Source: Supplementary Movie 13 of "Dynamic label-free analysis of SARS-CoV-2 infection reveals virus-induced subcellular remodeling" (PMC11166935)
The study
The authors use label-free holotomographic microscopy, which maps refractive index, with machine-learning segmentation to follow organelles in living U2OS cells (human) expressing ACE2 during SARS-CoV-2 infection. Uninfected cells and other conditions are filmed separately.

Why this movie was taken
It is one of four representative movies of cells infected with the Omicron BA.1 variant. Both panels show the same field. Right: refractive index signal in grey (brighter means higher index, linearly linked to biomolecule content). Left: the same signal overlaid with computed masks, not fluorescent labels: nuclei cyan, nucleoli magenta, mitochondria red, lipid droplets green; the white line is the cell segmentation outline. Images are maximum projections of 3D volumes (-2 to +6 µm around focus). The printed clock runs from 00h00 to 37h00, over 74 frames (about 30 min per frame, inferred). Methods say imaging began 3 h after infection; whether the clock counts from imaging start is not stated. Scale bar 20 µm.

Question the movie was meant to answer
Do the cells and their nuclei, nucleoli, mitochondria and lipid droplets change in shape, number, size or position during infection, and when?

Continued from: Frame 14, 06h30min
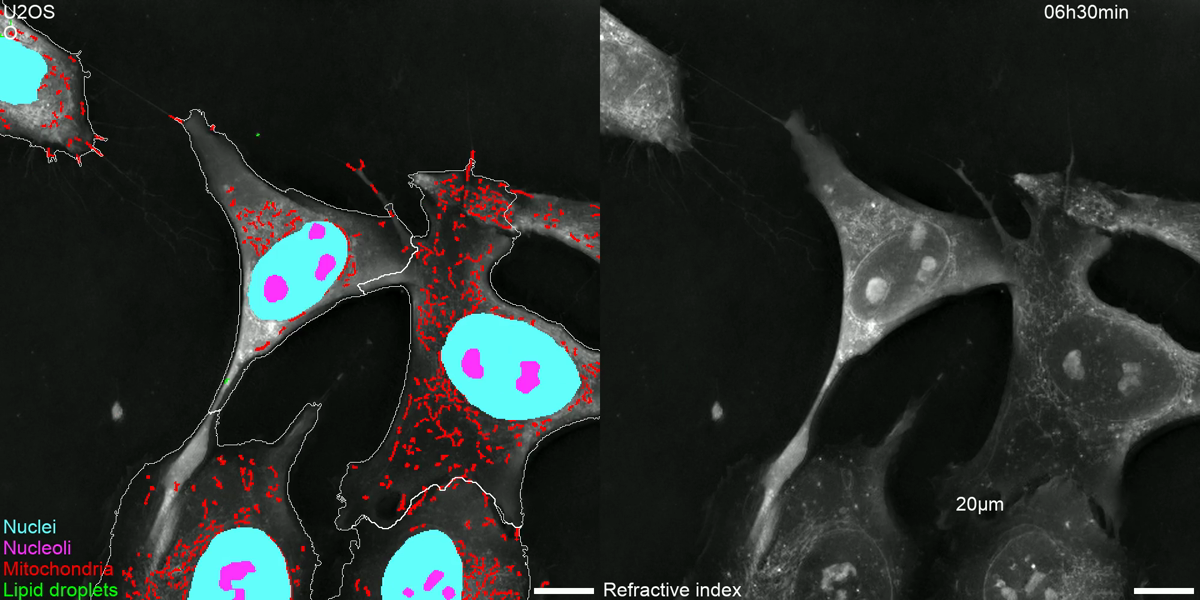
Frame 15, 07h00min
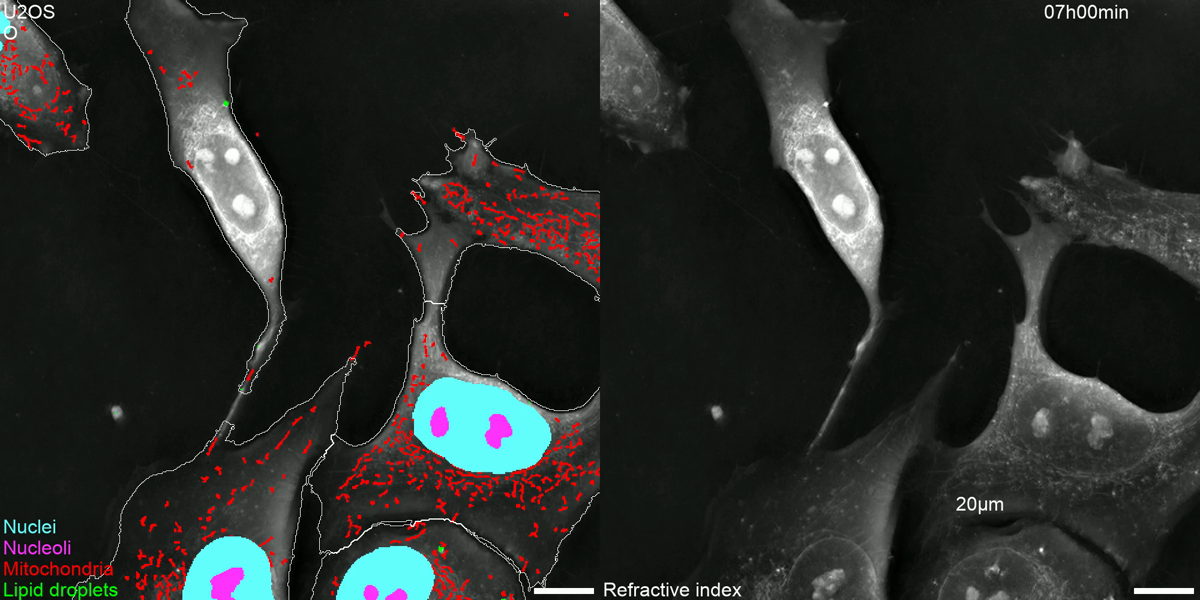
The middle cell has contracted again and released the upper cell, so their contact was temporary and once more did not lead to fusion. Its nucleus moved about 20 µm away behind a broad, thin front, while the thick part of its tail emptied, leaving a thin strand to the fifth cell's edge; contraction probably pulled the contents forward. Its body is now narrow and bright, and its nuclear mask and most mitochondrial masks are gone, yet the nucleus and three nucleoli remain visible. This repeat of the earlier cycle supports thickening rather than organelle loss.

The upper cell has shifted its body toward the sixth: its nucleus moved about 11 µm and its former broad arm narrowed to a neck whose tip still rests on the granular neighbour. Mitochondria now crowd on the opposite side of its nucleus, probably redistributed with the cytoplasm. The outline cuts the neck at its waist and gives its tip to the granular cell, although the neck looks continuous and the granular cell is a separate body.

The fifth cell extended its pointed arm, with mitochondria aligned along it. Droplets remain few, and viral injury is still not evident.

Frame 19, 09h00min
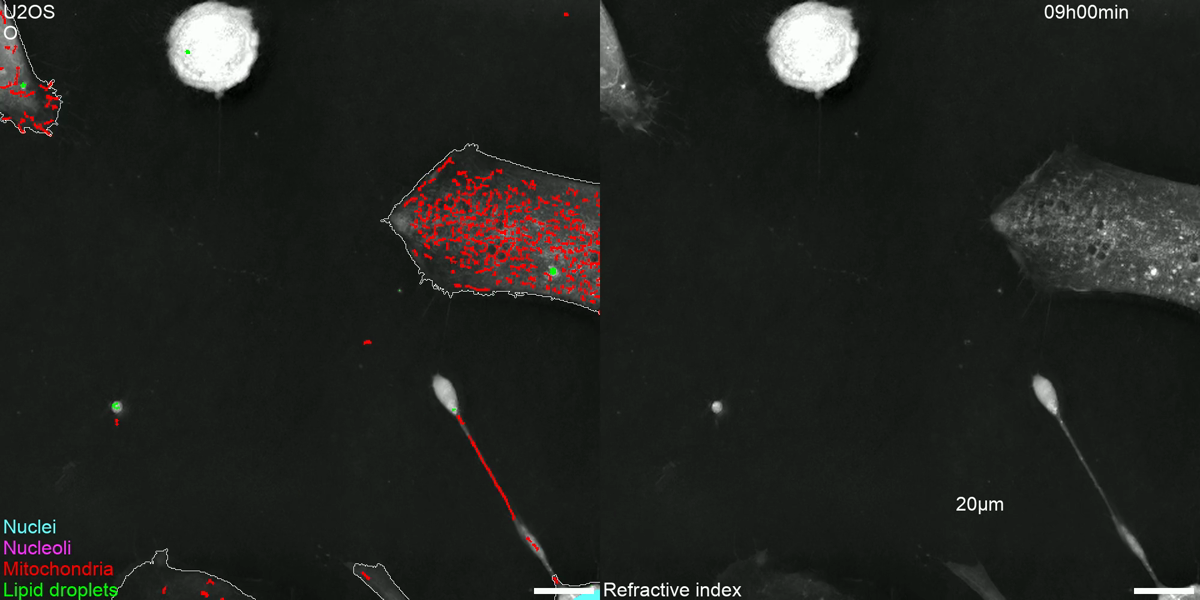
The middle cell has rounded up, perhaps to enter mitosis. It released its tail, drew in both ends by 08h00 and left fine retraction fibres. The smooth, unblebbed sphere argues against death. A rimmed nucleus with one large nucleolus is still visible inside it at 08h00, and the nucleolus at 08h30, so the nuclear envelope was intact after rounding. By 09h00 neither can be made out. That could be nuclear envelope breakdown, but the thick, near-saturated body could simply hide both, and infection-induced rounding remains possible. Its narrowing at 07h00 may have been the start of this rounding.

The upper cell's neck stretched into a beaded strand and let go of its granular neighbour by 09h00, leaving a bulb at its tip while the nucleus moved away. This shows that the contact was adhesion between two separate bodies, not fusion.

The granular neighbour now has clearer round, dark compartments among its short mitochondria, probably fluid-filled vacuoles. They could be macropinosomes or early stress; its droplets remain few.

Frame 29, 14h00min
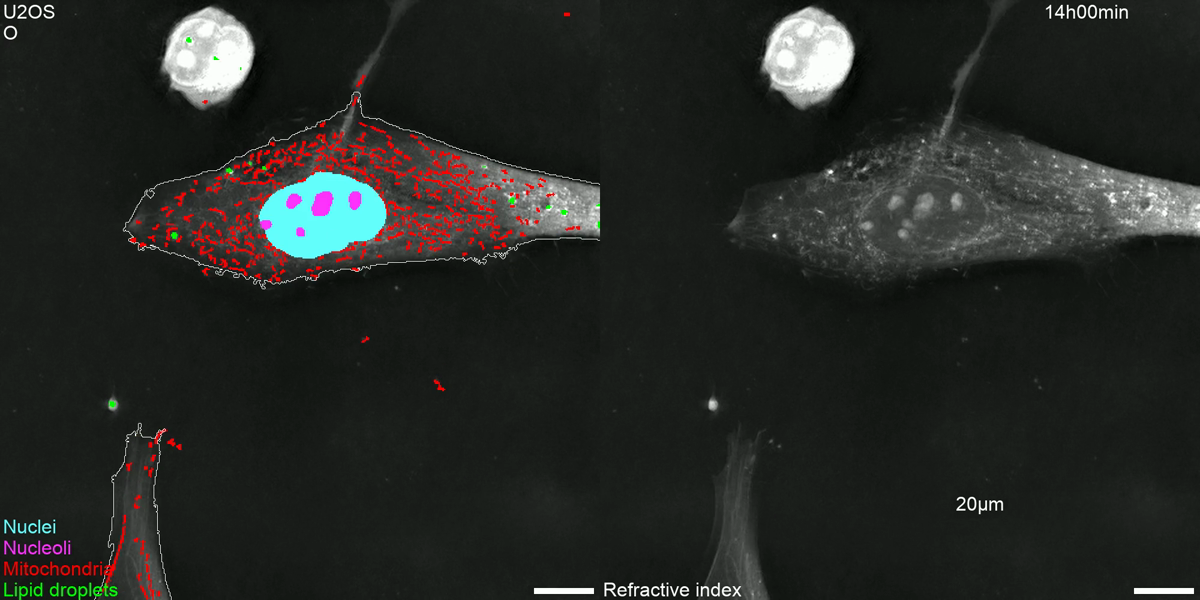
The rounded middle cell has stayed round for five hours without dividing, so ordinary mitosis now looks unlikely. From about 10h30 a paler area holding a bright round body shows again inside it, and by 14h00 it is a smooth-rimmed nucleus with dense nucleoli. A nucleus hidden throughout by the thick body is the simplest reading, though re-formation after failed mitosis is not excluded. Stress or infection-related rounding is possible, and no blebbing shows death.

A new cell crawled in from above and pressed against the vacuolated cell, with a clear border at 12h30-13h00. By 14h00 one outline covers both, but a thin dark seam still runs between them into the shared arm, with mitochondria lying along each side. The two cells are therefore probably overlapping or side by side rather than fused. The new cell's nucleus turned as its tail thinned, keeping compact nucleoli.

The vacuolated cell's dark compartments were conspicuous from 10h00 to 12h00 but sparse by 13h00, favouring transient macropinosomes over progressive vacuolation. Droplets remain few.

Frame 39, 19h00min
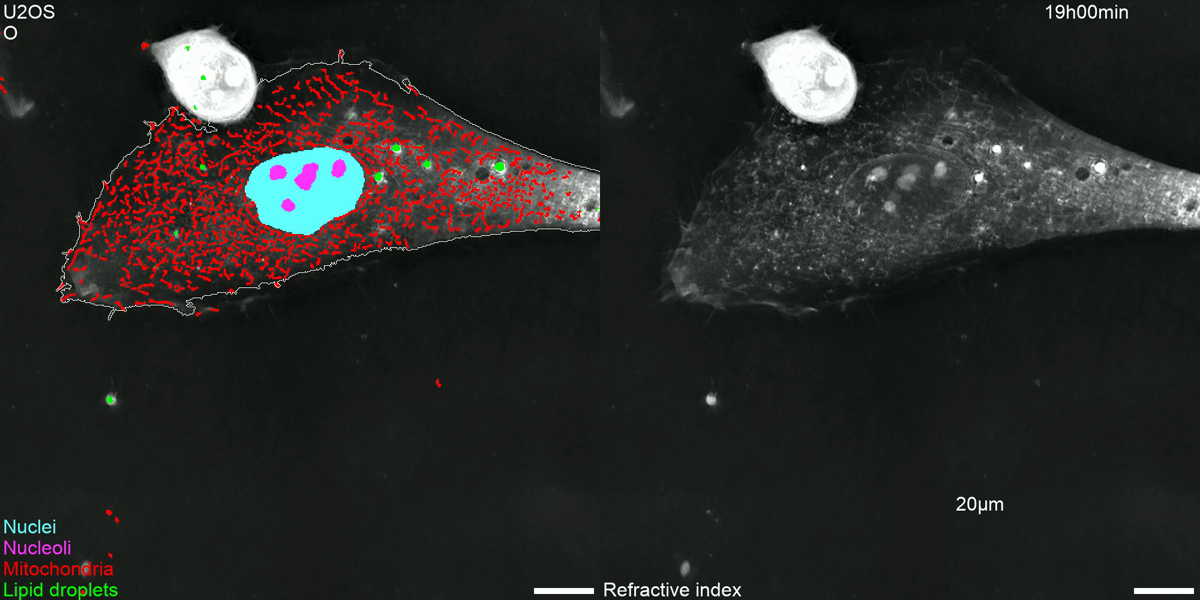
The new cell and the vacuolated cell probably fuse late in this interval, while slowing their crawling and spreading. The dark seam between them stayed continuous until 17h00, shrank to the lower edge by 17h30-18h00, and was gone by 19h00, leaving one field of cytoplasm. One cell sliding over the other could also hide it, so this remains the best candidate for fusion rather than proof; only one nucleus is in view. That nucleus moved only about 5-8 µm and kept several compact nucleoli.

Between 14h00 and 15h00 the upper strand widened into an arm carrying mitochondria, emptied back by 16h30 to a pointed corner, then flattened into a curved lamella by 19h00. Mitochondria now fill the flattened body. Their masked pieces are, if anything, longer than at 14h00, so there is no sign of fission, though thinning also makes each one easier to mask.

Bright clumps and fluid-dark vacuoles lay mostly on the vacuolated cell's side of the seam until 17h00, then lay near the nucleus as the seam disappeared. Mixing of contents therefore explains much of their appearance there, and new lipid storage is unproven.

The rounded cell's nucleus shows intermittently, for example at 16h30 and 18h30, so its absence in single frames means little. By 19h00 this cell is drop-shaped and touches the spreading cell, suggesting it is alive and perhaps re-attaching.

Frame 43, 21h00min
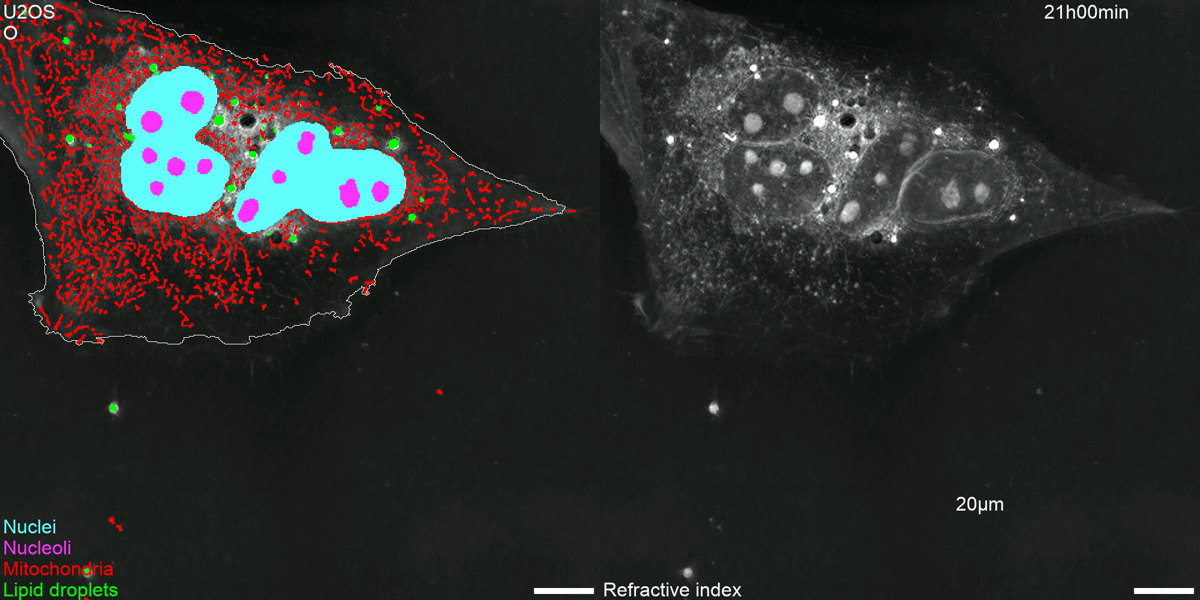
The cells have very probably fused into a syncytium with at least four nuclei, the strongest sign of infection so far. The rounded cell first thinned, revealing an intact nucleus with two nucleoli. Between 20h00 and 20h30 its dense body and border disappeared, and its nucleus came to lie against the spread cell's nucleus. Meanwhile two nuclei travelled in along the arm from the formerly vacuolated cell's side, about 15 µm per half hour, as expected if its seam was lost by fusion. They arrived as a pair, so that part may already have held two nuclei.

Spike on infected cells binding ACE2 on neighbours could drive this, although BA.1 is poorly fusogenic in other work (PMC10866063); close overlap remains possible. The nuclei now crowd around shared granular cytoplasm and vacuoles, probably gathered along microtubules. Their envelopes still form separate rims, so the joined nuclear masks do not mean nuclear fusion.

Mitochondria have thinned out along the lower margin. More droplets are masked, but pooled cytoplasm could explain this without new lipid synthesis. Another cell, with long mitochondrial threads, now touches the group.

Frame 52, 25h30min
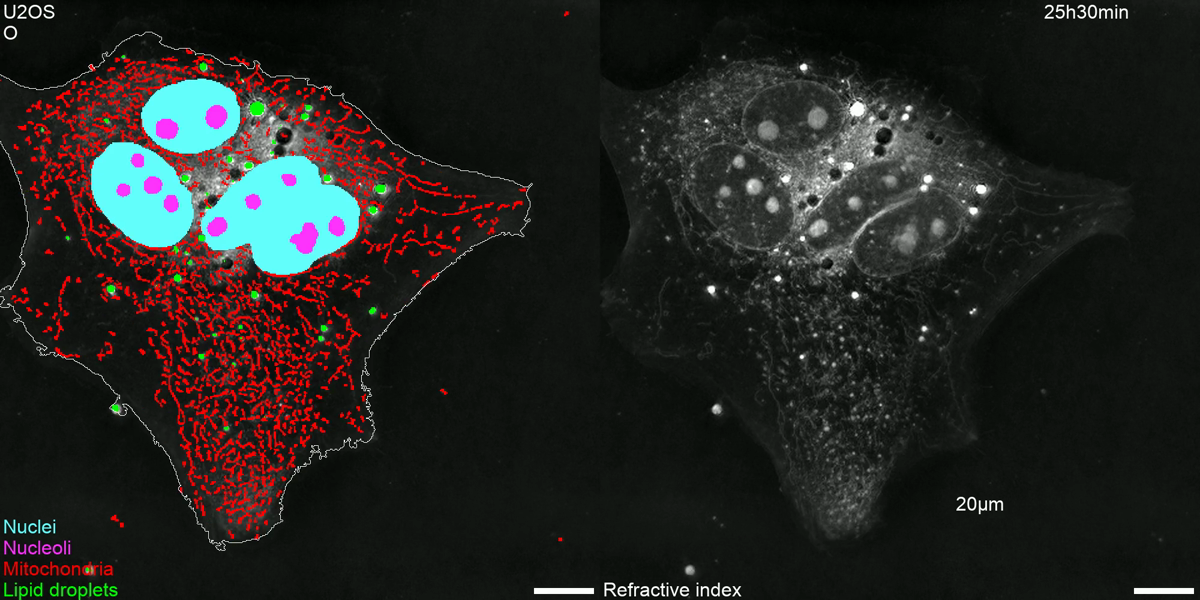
The four nuclei now move as one body, which strengthens the case for a syncytium over stacked cells. For 4.5 hours they have stayed around the same bright, granular centre, with no border visible between them and their nucleoli still compact. They shifted only about 3-11 µm, while the shared margin advanced roughly 35 µm. The upper two nuclei have drawn apart with smooth outlines, confirming that they had not fused; the other pair still shows a rim between them.

The syncytium spread a broad lamella by 24h00, then drew in its sides to leave a tapering arm by 25h30. Mitochondria refilled the lower margin by 22h30 and now crowd this arm, with longer threads toward the other corner, so their earlier thinning there was temporary and there is no general fragmentation.

Lipid droplets are masked more often, their total masked area growing by about a fifth with no nucleus added, and one bright body beside the vacuoles has enlarged. Continued pooling explains this less well now, so lipid storage is plausible, though flattening could also expose droplets. Vacuoles persist.

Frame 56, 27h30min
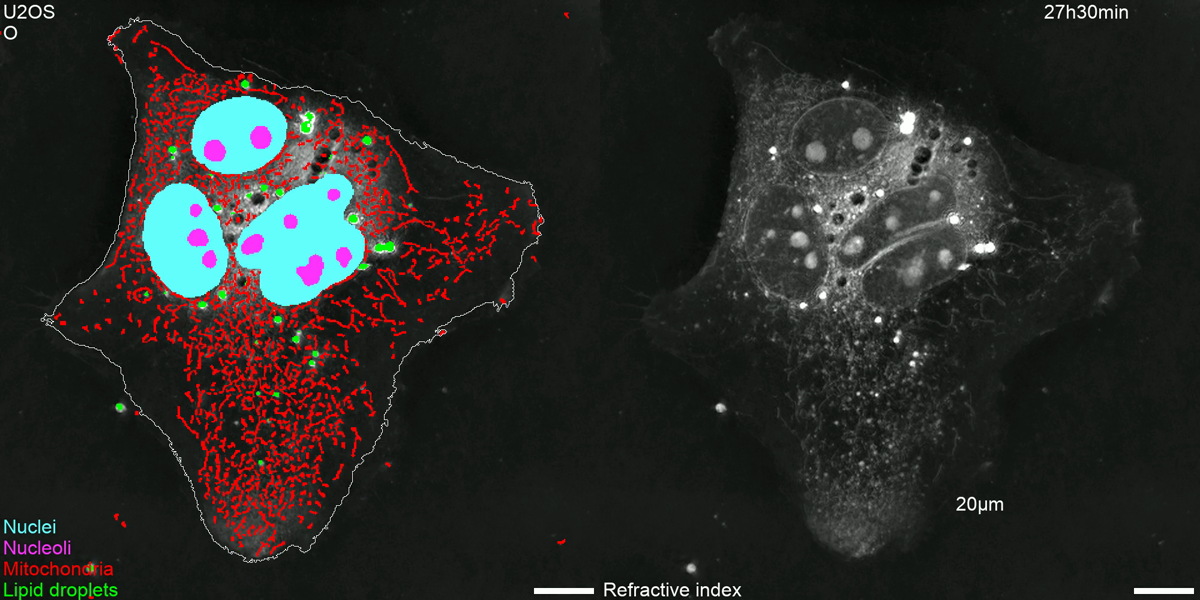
The syncytium is pulling in one flank and drawing its nuclei closer, probably by actomyosin contraction. The flank beside the left-hand nucleus withdrew nearly 20 µm, mostly from 26h30, leaving a concave edge held between two anchored points. The two nuclei nearest it moved about 10 µm toward the other pair, which shifted about 6 µm. All four remain separate, with a sharp rim between the tight pair, and their nucleoli stay compact. Moving together strengthens the case for shared cytoplasm.

The opposite corner opened into a lamella. Mitochondria filled it as a mixture of short pieces and threads up to about 12 µm long, at 27h00 and at 27h30 alike, so fission there is not established. The lower arm holds mostly short ones.

The large bright body has become an irregular clump and droplets pair up elsewhere, suggesting clustering or coalescence. Their number shows no clear rise, so further lipid build-up is unproven. The largest vacuole gave way to a row of smaller ones, possibly by division or rearrangement.

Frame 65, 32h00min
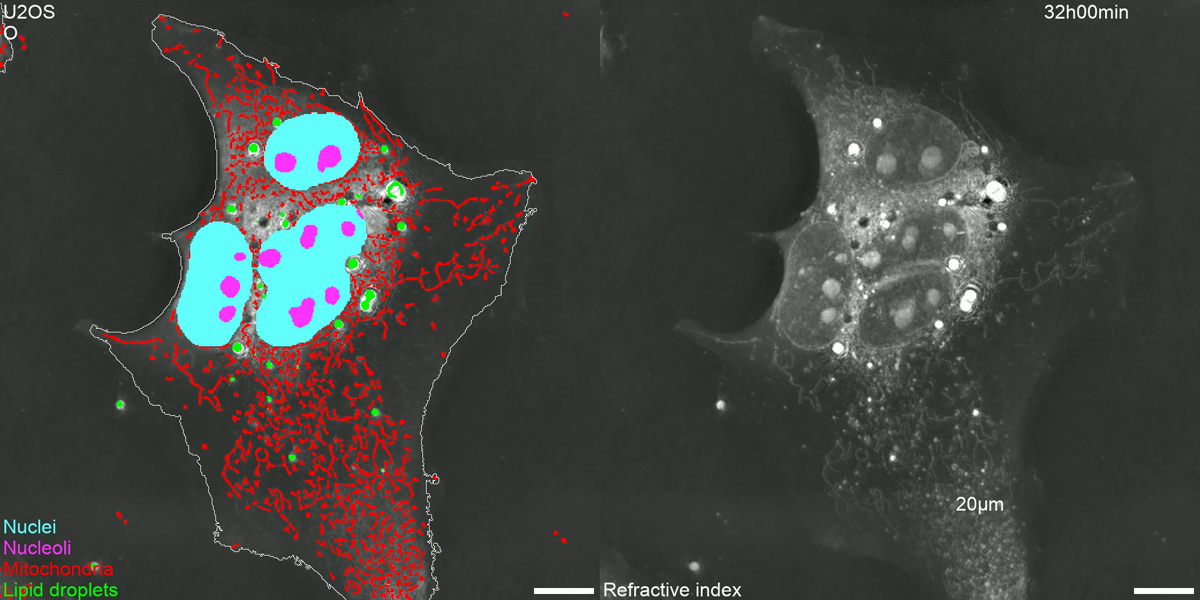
The syncytium is moving as a single contractile unit: it empties its left-hand flank while pushing its lower arm out of the field. That flank withdrew in steps, most clearly after 31h00, into smooth arcs pinned at narrow points, as expected for a cortex under actomyosin tension over remaining adhesions. The left-hand nucleus is now narrower and lies against this edge, probably squeezed by it. The four nuclei moved about 4-13 µm and still surround the shared granular centre, with nucleoli compact and the tight pair separate.

Long mitochondrial threads, some over 15 µm, run through the right-hand corner and others appeared at the left, so there is no lasting general fission. The lower arm still holds mostly short ones.

The irregular droplet clump became one rounded body by 30h00, suggesting coalescence, while the doublet beside the nuclei only reoriented. Smaller droplets look somewhat larger, consistent with lipid storage, though focus affects apparent size. Dark vacuoles persist beside the nuclei and the droplets; they look fainter at 32h00, but the whole background is brighter in that frame, so this is not evidence of loss, and they have not clearly multiplied.

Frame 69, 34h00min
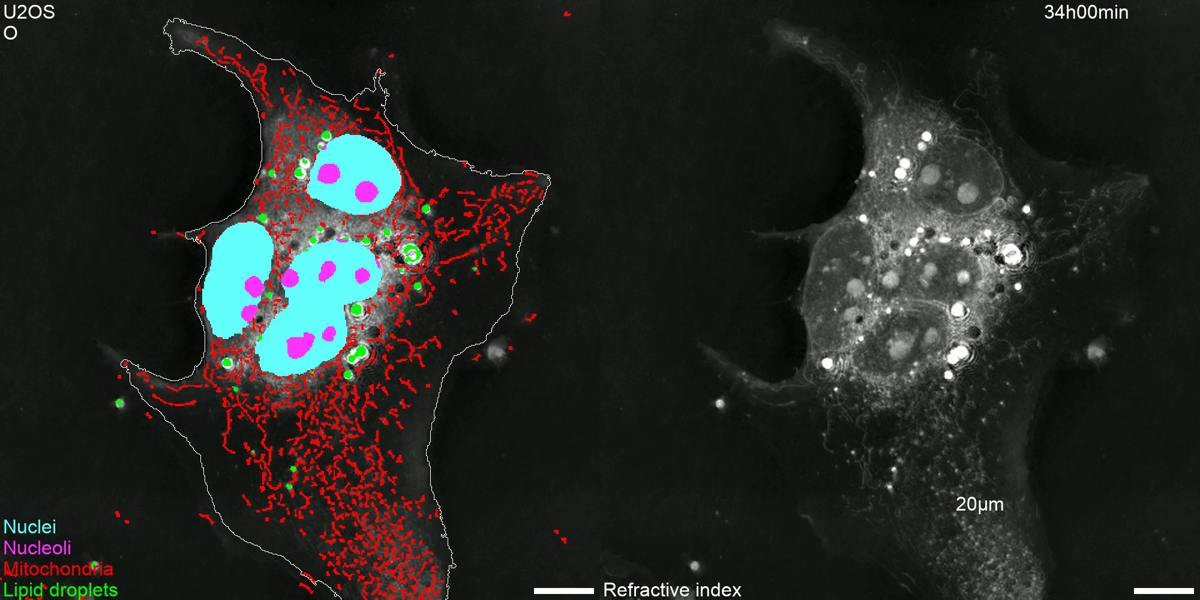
The syncytium is turning its whole nuclear cluster while drawing its body away from the left-hand flank. The four nuclei, the granular centre and its large droplets shifted about 4-9 µm and rotated together, clockwise by roughly 10-20°. The upper nucleus itself turned further, about 30°, because its two nucleoli changed orientation within the cluster. This further supports one shared cytoplasm, probably turned by motors pulling on nuclei along microtubules and by uneven cortical contraction. The upper-left arm narrowed towards a tail as the concave edge moved inward.

The tight pair now meets over a shorter front with a rim still visible, so these nuclei remain separate after hours of contact. Nucleoli are still compact.

Bright droplets now cluster beside the upper nucleus, and a row of small ones lines the nucleus below it. Their total masked area is unchanged since 32h00, so regrouping explains this better than new storage in this interval. Small dark vacuoles persist. Mitochondria in the lower arm remain mostly short, without a clear new change.

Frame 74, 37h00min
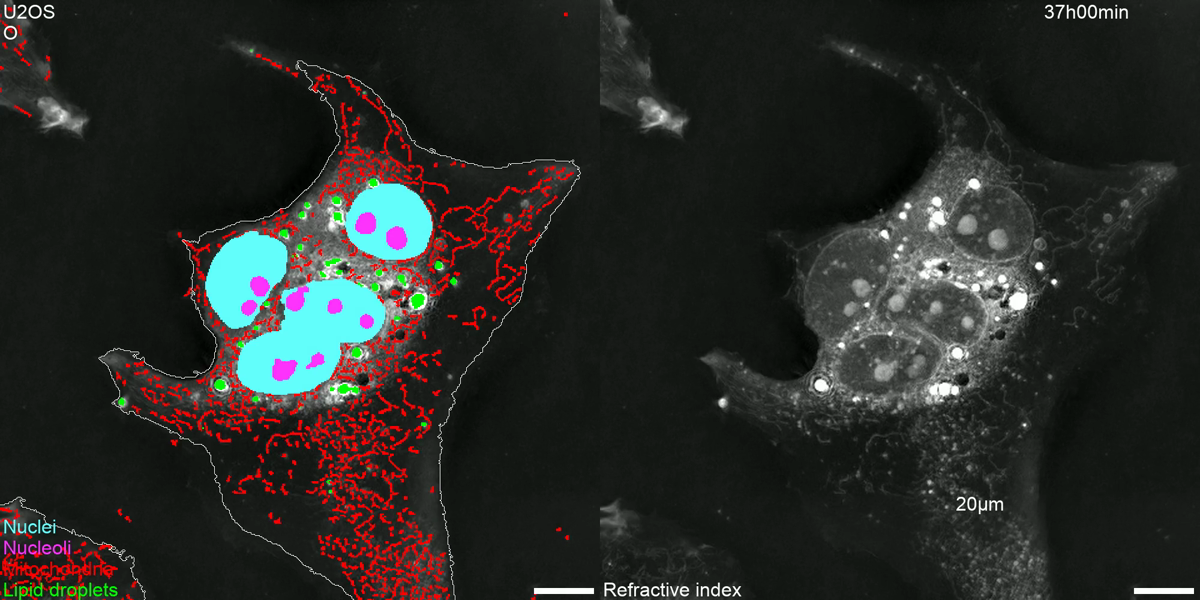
The syncytium is still alive and contractile at the end of the movie. Its nuclear cluster kept turning clockwise around the granular centre, by about 20° since 34h00: the upper nucleus moved about 10 µm towards the middle one without spinning further itself, while the lower nucleus swung nearly horizontal. The left-hand nucleus barely travelled but became rounder as the concave edge beside it shifted, which supports the idea that the edge had been squeezing it. The tight pair still shows a rim, so these nuclei remain separate, and nucleoli stay compact.

The upper-left arm thinned into a retracting tail, while the lower-left arm filled with mitochondria and brighter cytoplasm. In the right-hand corner, mitochondria became longer threads by 35h30 and remained so, whereas those far down the lower arm stayed mostly short. This regional difference argues against general fragmentation.

Bright droplets and granules now crowd between the upper and middle nuclei beside dark vacuoles. Masked droplet area has risen about 1.7-fold since 21h00 with no nucleus added, and now equals nearly 6% of nuclear area, against about 0.3% or less in two uninfected movies and 1% or less in an uninfected Syncytin-1 syncytium. Lipid storage therefore fits better than pooling or crowding alone. Without a viral marker, infection remains inferred, from the apparent fusion and these droplets.

